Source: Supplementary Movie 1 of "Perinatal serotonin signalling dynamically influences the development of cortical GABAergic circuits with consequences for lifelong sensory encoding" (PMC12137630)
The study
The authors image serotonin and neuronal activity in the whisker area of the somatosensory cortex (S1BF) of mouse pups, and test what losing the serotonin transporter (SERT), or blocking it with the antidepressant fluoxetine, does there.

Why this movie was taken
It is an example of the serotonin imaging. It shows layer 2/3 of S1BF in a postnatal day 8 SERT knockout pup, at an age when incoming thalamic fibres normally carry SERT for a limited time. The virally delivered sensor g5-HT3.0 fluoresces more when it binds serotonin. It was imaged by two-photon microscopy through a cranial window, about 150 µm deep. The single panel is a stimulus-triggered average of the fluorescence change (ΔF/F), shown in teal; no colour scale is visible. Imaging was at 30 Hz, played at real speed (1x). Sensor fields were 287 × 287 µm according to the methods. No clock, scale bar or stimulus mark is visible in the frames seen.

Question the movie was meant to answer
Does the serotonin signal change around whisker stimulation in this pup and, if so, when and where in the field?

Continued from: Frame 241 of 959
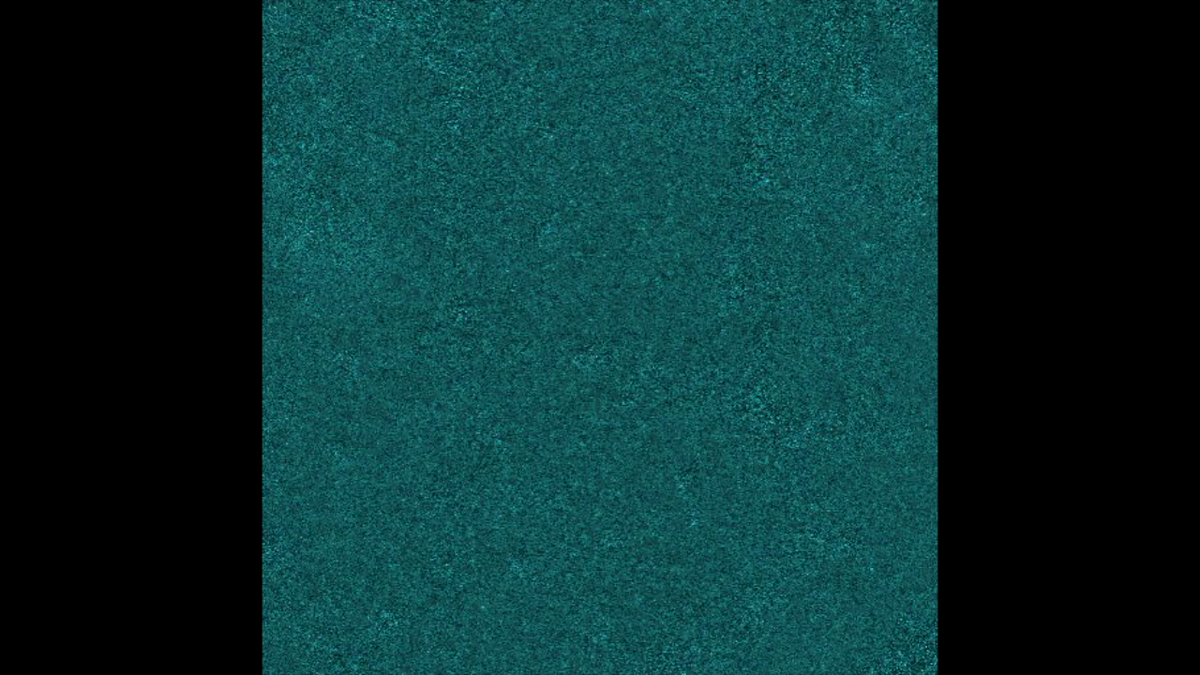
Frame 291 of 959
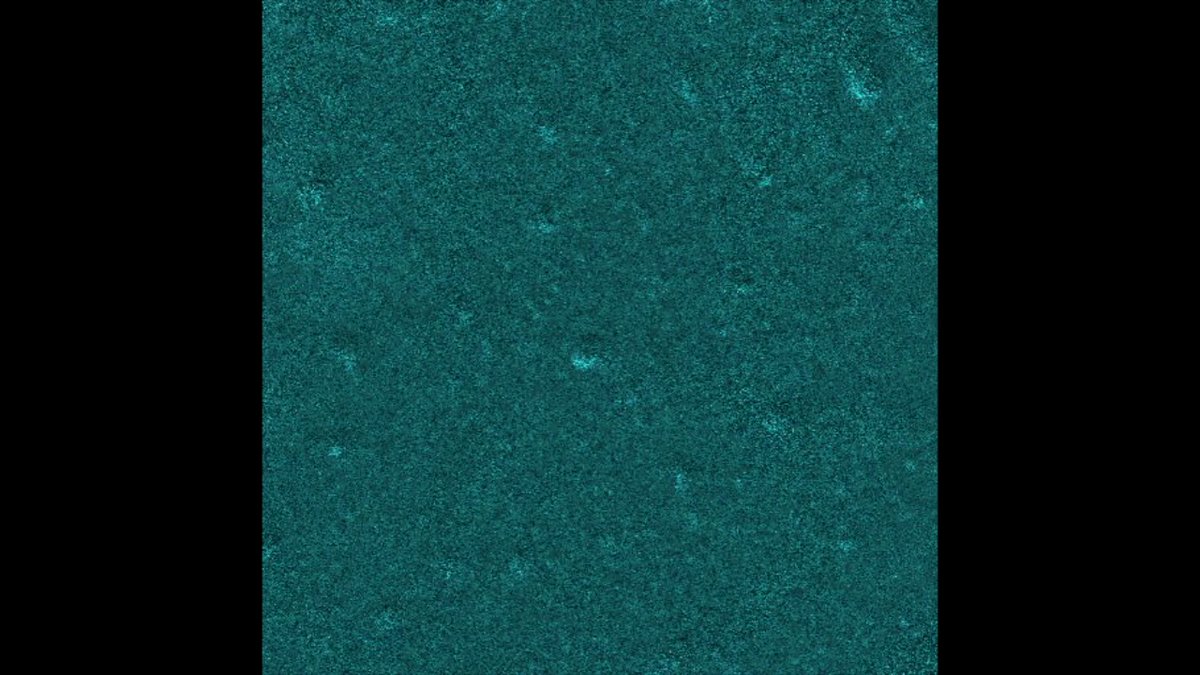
Extracellular serotonin in layer 2/3 still shows no clear general rise, but about twenty spots, cell-body-sized or smaller, brighten together by 3.8 s after onset. They strengthen gradually for about a second and a half, led by the patch near one corner, and then jump in the last image, when most, including the central one, become distinct. The neuropil between them stays near its earlier level, and the haze near the lateral edge does not keep growing.

The spots coincide with rounded gaps in the sensor's baseline, most 4 to 10 µm across, such as cell bodies or vessels cut across. On average a dark margin deepens on the same side as each spot brightens. Bright neuropil shifting into one side of such gaps, while they cover neuropil on the other, would give these pairs, so a small tissue movement is the likeliest cause. If the pup moved in response to the stimulus, it would survive averaging.

Serotonin binding near these gaps could also brighten fixed places, but should not darken one side. Spots that lose those margins while the neuropil lifts would favour serotonin.

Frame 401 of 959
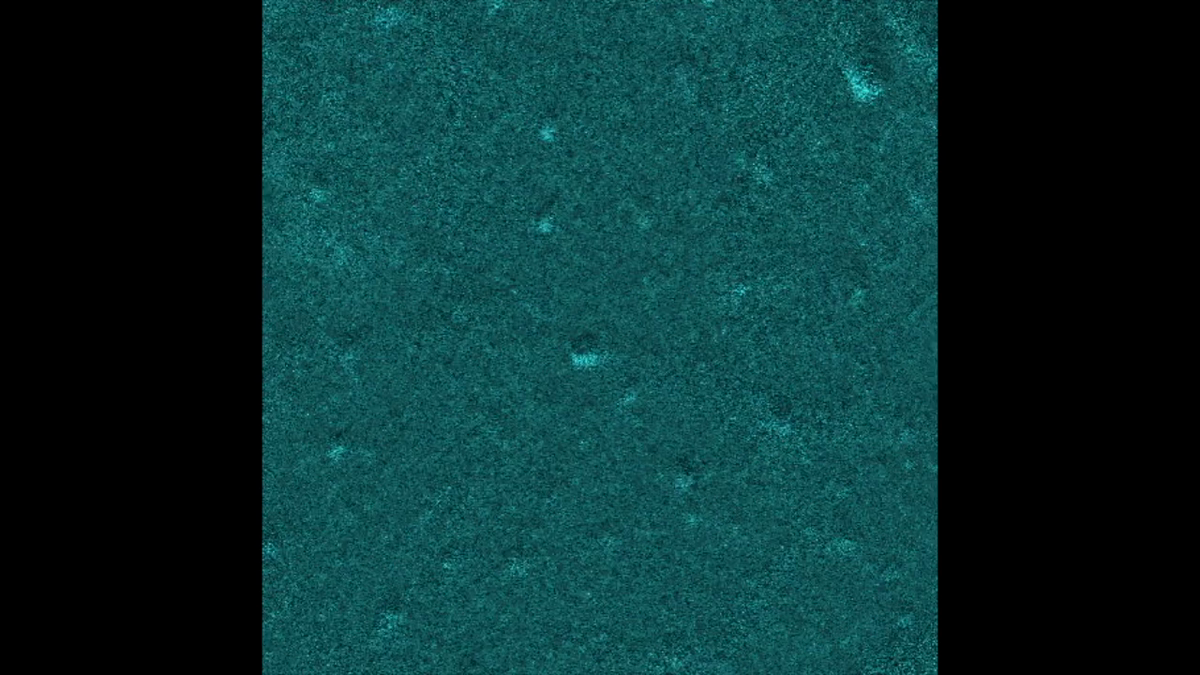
Extracellular serotonin in layer 2/3 still shows no clear general rise about seven and a half seconds after the stimulus. What lasts is the set of cell-sized spots: the central one and the corner patch stay in place throughout, weaken around the middle of the interval, then recover and are strongest at the end, with many fainter ones following the same course.

Lasting signal is what slow clearance without SERT would predict, but the bright sides and the dark margins strengthen and weaken together, nearly all with the dark margin on the same side, and the surrounding neuropil stays near its earlier level. A small, sustained displacement of cell bodies or vessel borders, poor in sensor, against the brighter neuropil therefore fits better. That weakens the earlier idea of a brief twitch; a slower postural shift or change in blood volume is a guess. The lateral haze persists without growing steadily.

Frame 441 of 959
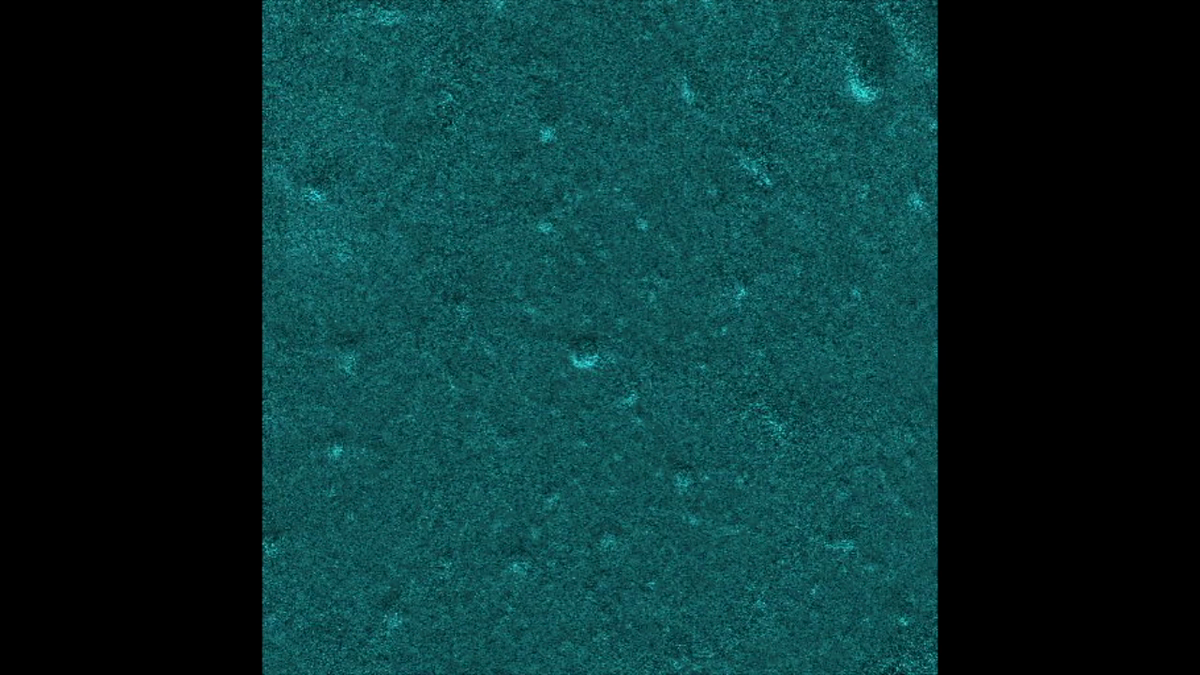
Extracellular serotonin in layer 2/3 may be starting to rise in the neuropil near one lateral edge, where the diffuse haze broadens and strengthens over the last two image steps to span several tens of micrometres, slightly above its pre-stimulus level. The rest of the neuropil stays close to its earlier level. A diffuse, edgeless lift is what serotonin spreading from raphe axons without SERT uptake would give.

The cell-sized spots strengthen in the same last step, however. The central spot sharpens into a bright crescent about the width of a cell body, facing a dark one, and the corner patch keeps its elongated dark margin. This still fits slight displacement of sensor-poor cell bodies or vessel borders better than binding, and the haze growing at the same moment suggests that the same displacement may add to it.

Almost nine seconds have passed since onset, enough to argue against a large, fast surge.

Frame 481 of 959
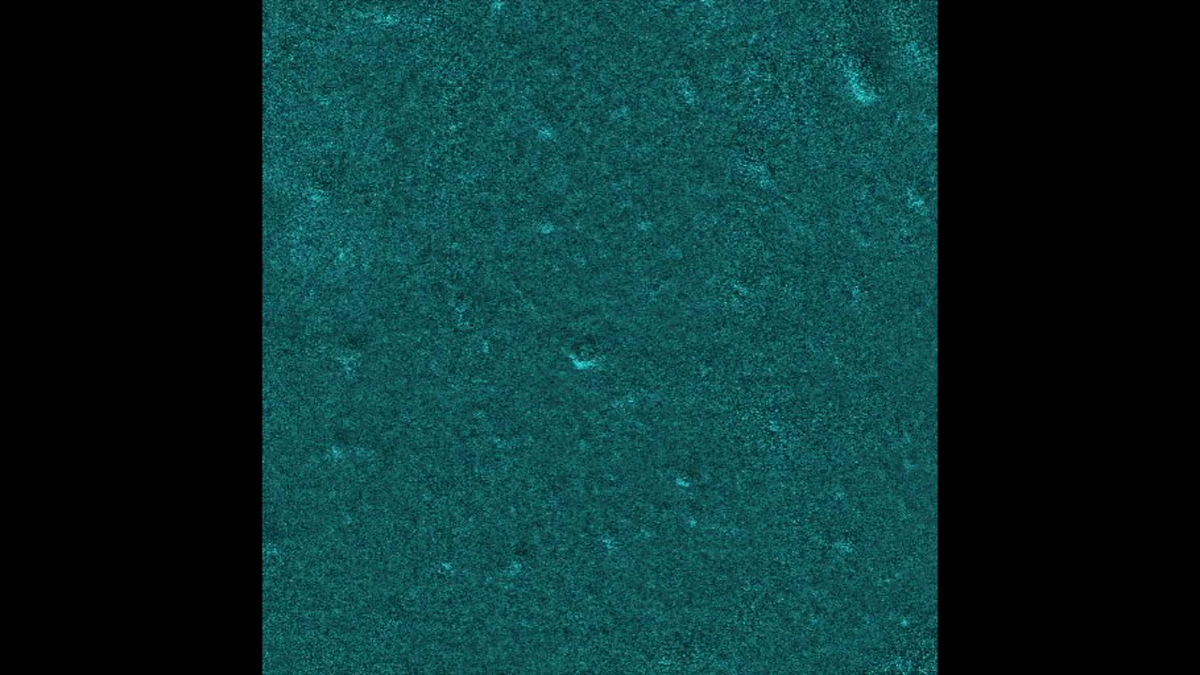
Extracellular serotonin in layer 2/3 still shows no large general rise, but the local signals reach their strongest yet at about nine to ten seconds after stimulus onset. The cell-sized spots climb further for the first two image steps and then weaken together over the last two. Their dark margins deepen and lighten with them. The central crescent ends thinner around a mottled dark core, while the corner patch stretches along its dark margin. Such a shared, two-signed change is easier to explain by tissue shifting away from and then partly back toward its baseline position than by many cells gaining and losing bound serotonin at once. The central partial ring resembles the one seen soon after onset, so it probably outlines a fixed, sensor-poor cell body or vessel.

The haze near the lateral edge holds its raised level and extends faintly toward the nearest corner. Averaged over many images, the neuropil in that half of the field is also very slightly higher than before the stimulus. A small serotonin increase that lingers without SERT would do this, but it coincides with the greatest displacement, so a slight focal change explains it as well.

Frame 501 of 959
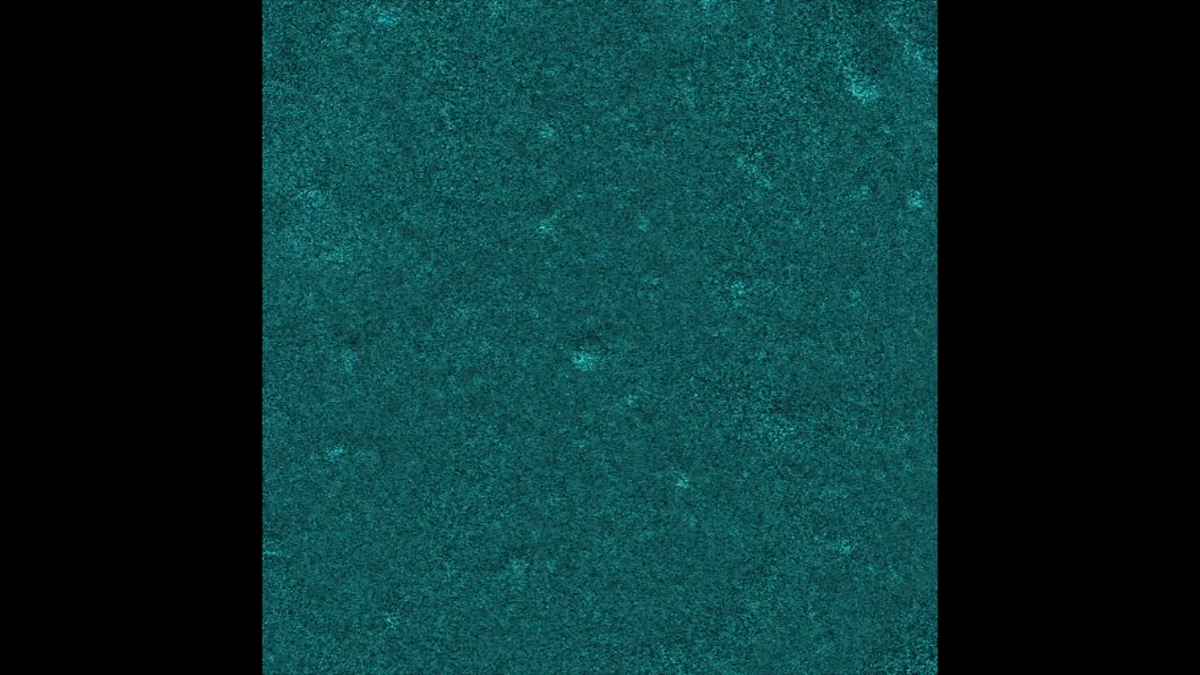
Extracellular serotonin in layer 2/3 still shows no general rise about eleven seconds after onset, and the cell-sized signals continue to decline. Over two image steps the central crescent shortens, then becomes a rounded patch about one cell body wide, with its dark core filled in and only a faint dark margin left. Many smaller spots fade, while others stay at fixed sites. Across the sites as a group the dark margins remain, and the corner patch still borders a dark band.

The tissue has probably moved further back toward its baseline position, weakening the paired bright and dark edges. A rounded patch could also be serotonin bound near one cell, which should linger without SERT, but the neuropil around it does not lift, so a small change in focal depth is at least an equal explanation.

In the neuropil near the lateral edge, the haze persists, with a slight decline from its recent strongest level.

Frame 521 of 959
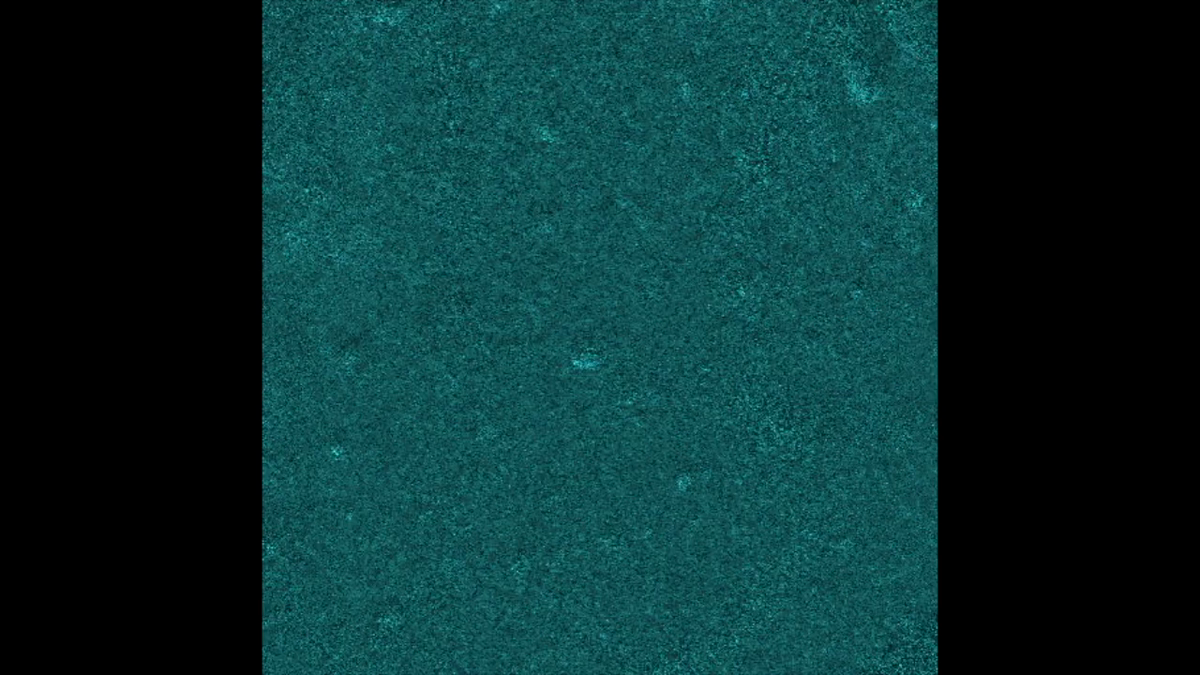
Extracellular serotonin in layer 2/3 still shows no general rise about eleven and a half seconds after onset, and the local signals ease further. In the neuropil near the lateral edge, the haze looks patchier and slips a little, but averaged over its area it remains clearly above its surroundings. Its faint extension toward the nearest corner shrinks more. Serotonin lingering without SERT could decline slowly like this, and so could a baseline drift.

The central cell-sized patch flattens over the same steps into a thin bar, with a faint speckled arc beside it, and many smaller spots weaken while keeping their sites. The rounded patch was therefore short-lived, which weakens the idea that it showed serotonin bound near one cell. A cell body or vessel shifting slightly in position or focal depth explains the changing outline better. The corner patch softens but still borders its dark band.

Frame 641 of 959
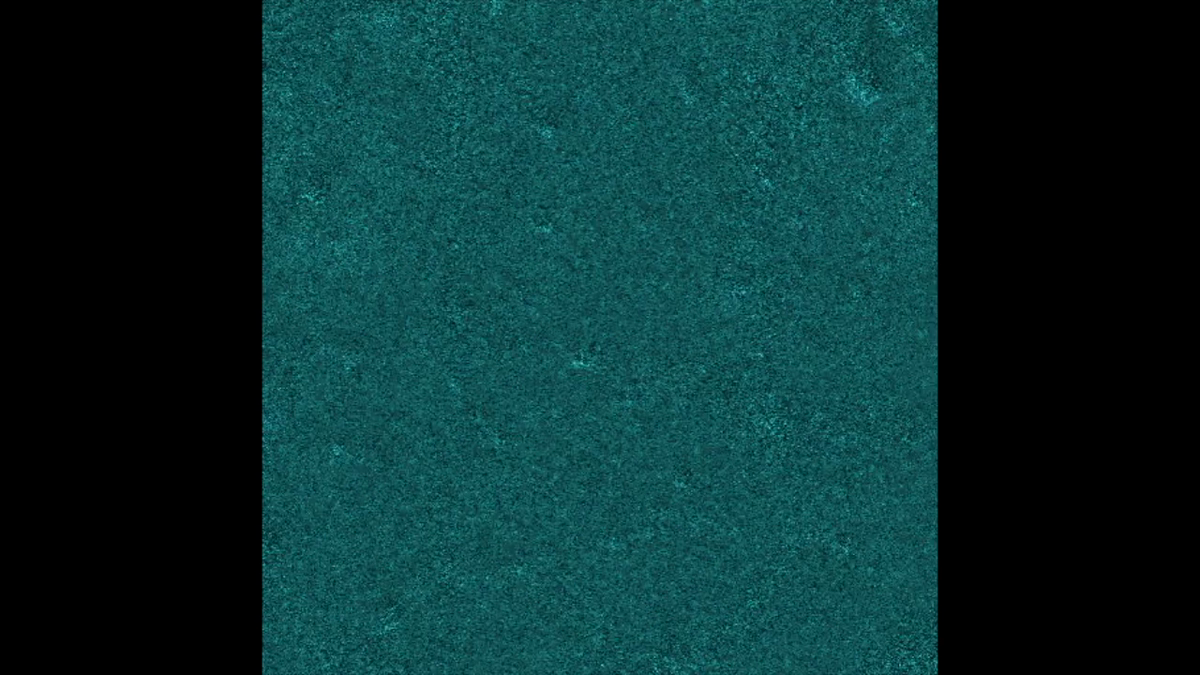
Extracellular serotonin in layer 2/3 still shows no general rise by about fifteen and a half seconds after onset, as the neuropil stays near its earlier level. The haze near the lateral edge persists throughout, flickering in grain but easing only slightly over four seconds, without building or spreading.

The central cell-sized signal stays in place but alternates between crescent, bar and partial ring, ending as a thin streak. The corner patch keeps its dark band, and fainter spots dim and recover together at fixed sites, at roughly half their strongest level or less. Bound serotonin should not come and go this fast without SERT, so small shifts of sensor-poor cell bodies or vessel borders against the neuropil remain likelier.

The stimulus may simply not drive much time-locked release from raphe axons in this pup. Alternatively, SERT loss raises resting extracellular serotonin in adult mouse cortex (PMC3137209), and an already partly occupied sensor would show smaller changes; ΔF/F cannot reveal this.

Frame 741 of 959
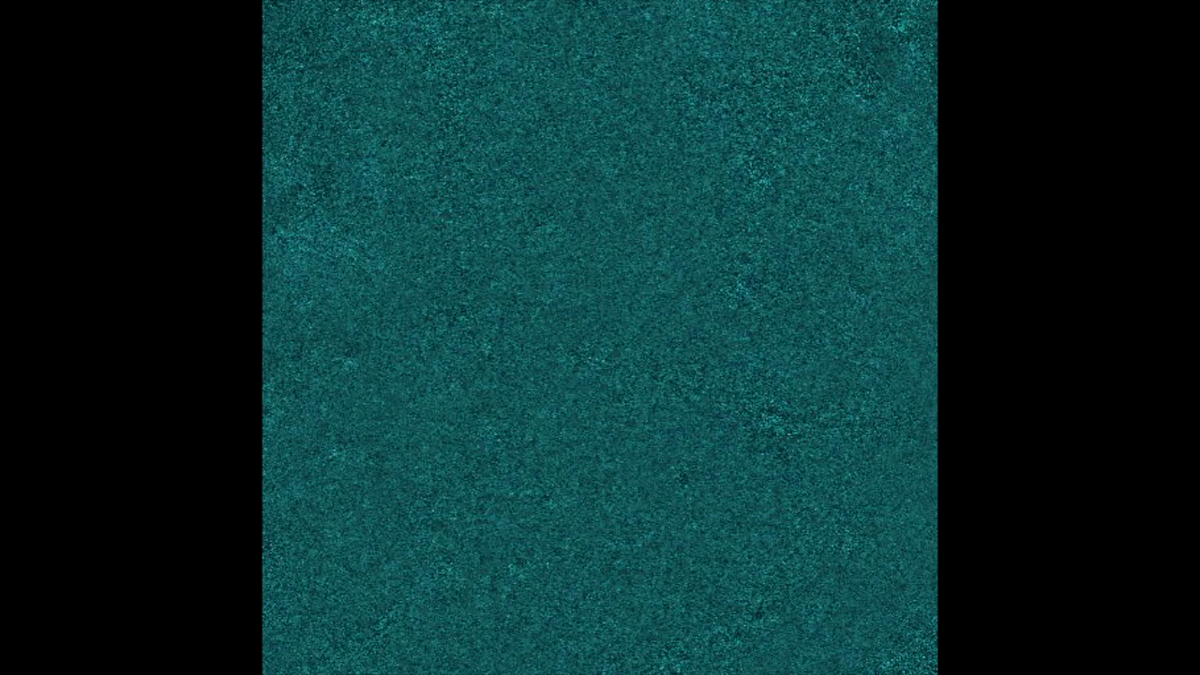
Extracellular serotonin in layer 2/3 still shows no general rise by about nineteen seconds after onset, but the cell-sized signals strengthen together and then nearly disappear. The central crescent and several fainter spots sharpen over the first second or two, alongside the corner patch and its dark band. Over roughly the last second most of them fade, and by the end the central cell-sized site is barely distinguishable, while the corner patch has lost its bright edge and most of its dark band.

Serotonin clearance would dim bright sites without also filling in the dark ones. The paired loss therefore supports tissue returning close to its baseline position or focal depth, probably after a slow movement or blood-volume change.

In the same last second, the tissue in the corner on the haze side begins to dim below its surroundings, which fits a shared change in position, focus or blood volume. The haze itself remains as the spots vanish, so displacement may not explain all of it. A small serotonin increase lingering without SERT is possible, but the haze was already there before the stimulus.

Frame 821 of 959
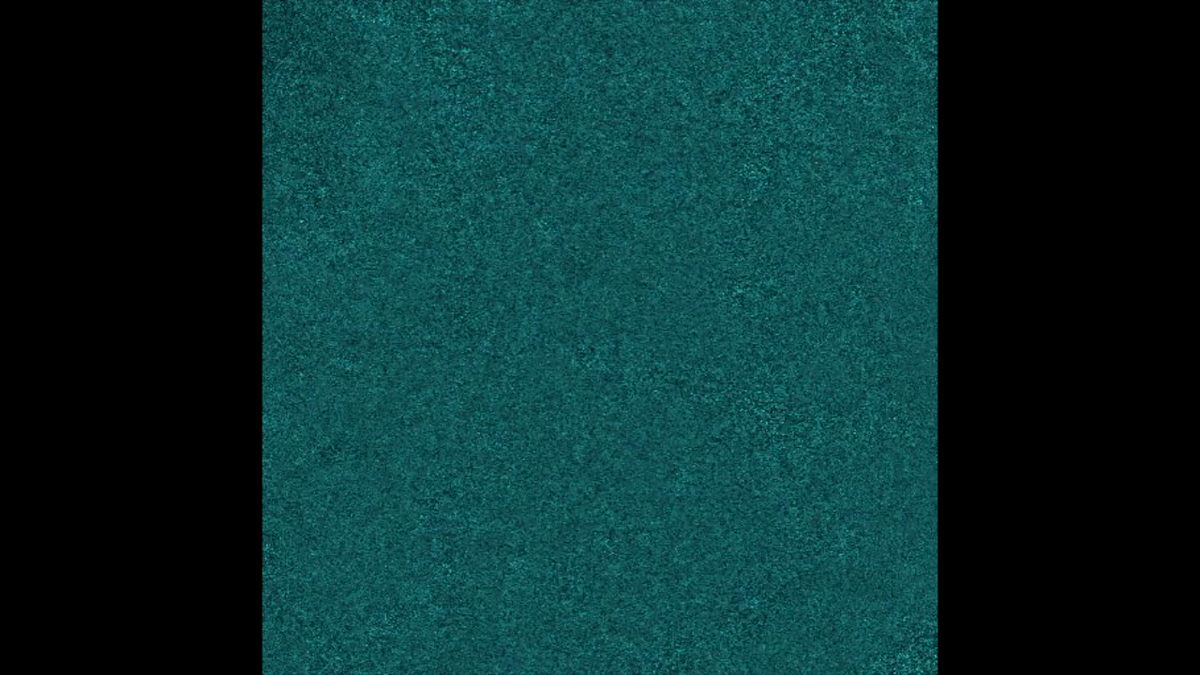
Extracellular serotonin in layer 2/3 still shows no general rise by about twenty-one and a half seconds after onset. The sensor's ΔF/F is close to its pre-stimulus appearance over most of the field, but the corner on the haze side dims further at the start and then stays below its surroundings. The neuropil in that half of the field also dips very slightly, in a single image. A fall in serotonin would dim the sensor, but a step this abrupt, just after the cell-sized spots vanished, fits a change in tissue position, focus or blood volume better.

The haze near the lateral edge thins, partly returns, then thins again near the end. Slow serotonin clearance without SERT could give a gradual loss, as could baseline drift. The cell-sized signals do not recover as a group: the corner patch and the central site stay near the noise.

Any whisker-driven release from raphe axons is therefore too weak, too variable between trials or too masked by resting serotonin to detect by eye here.

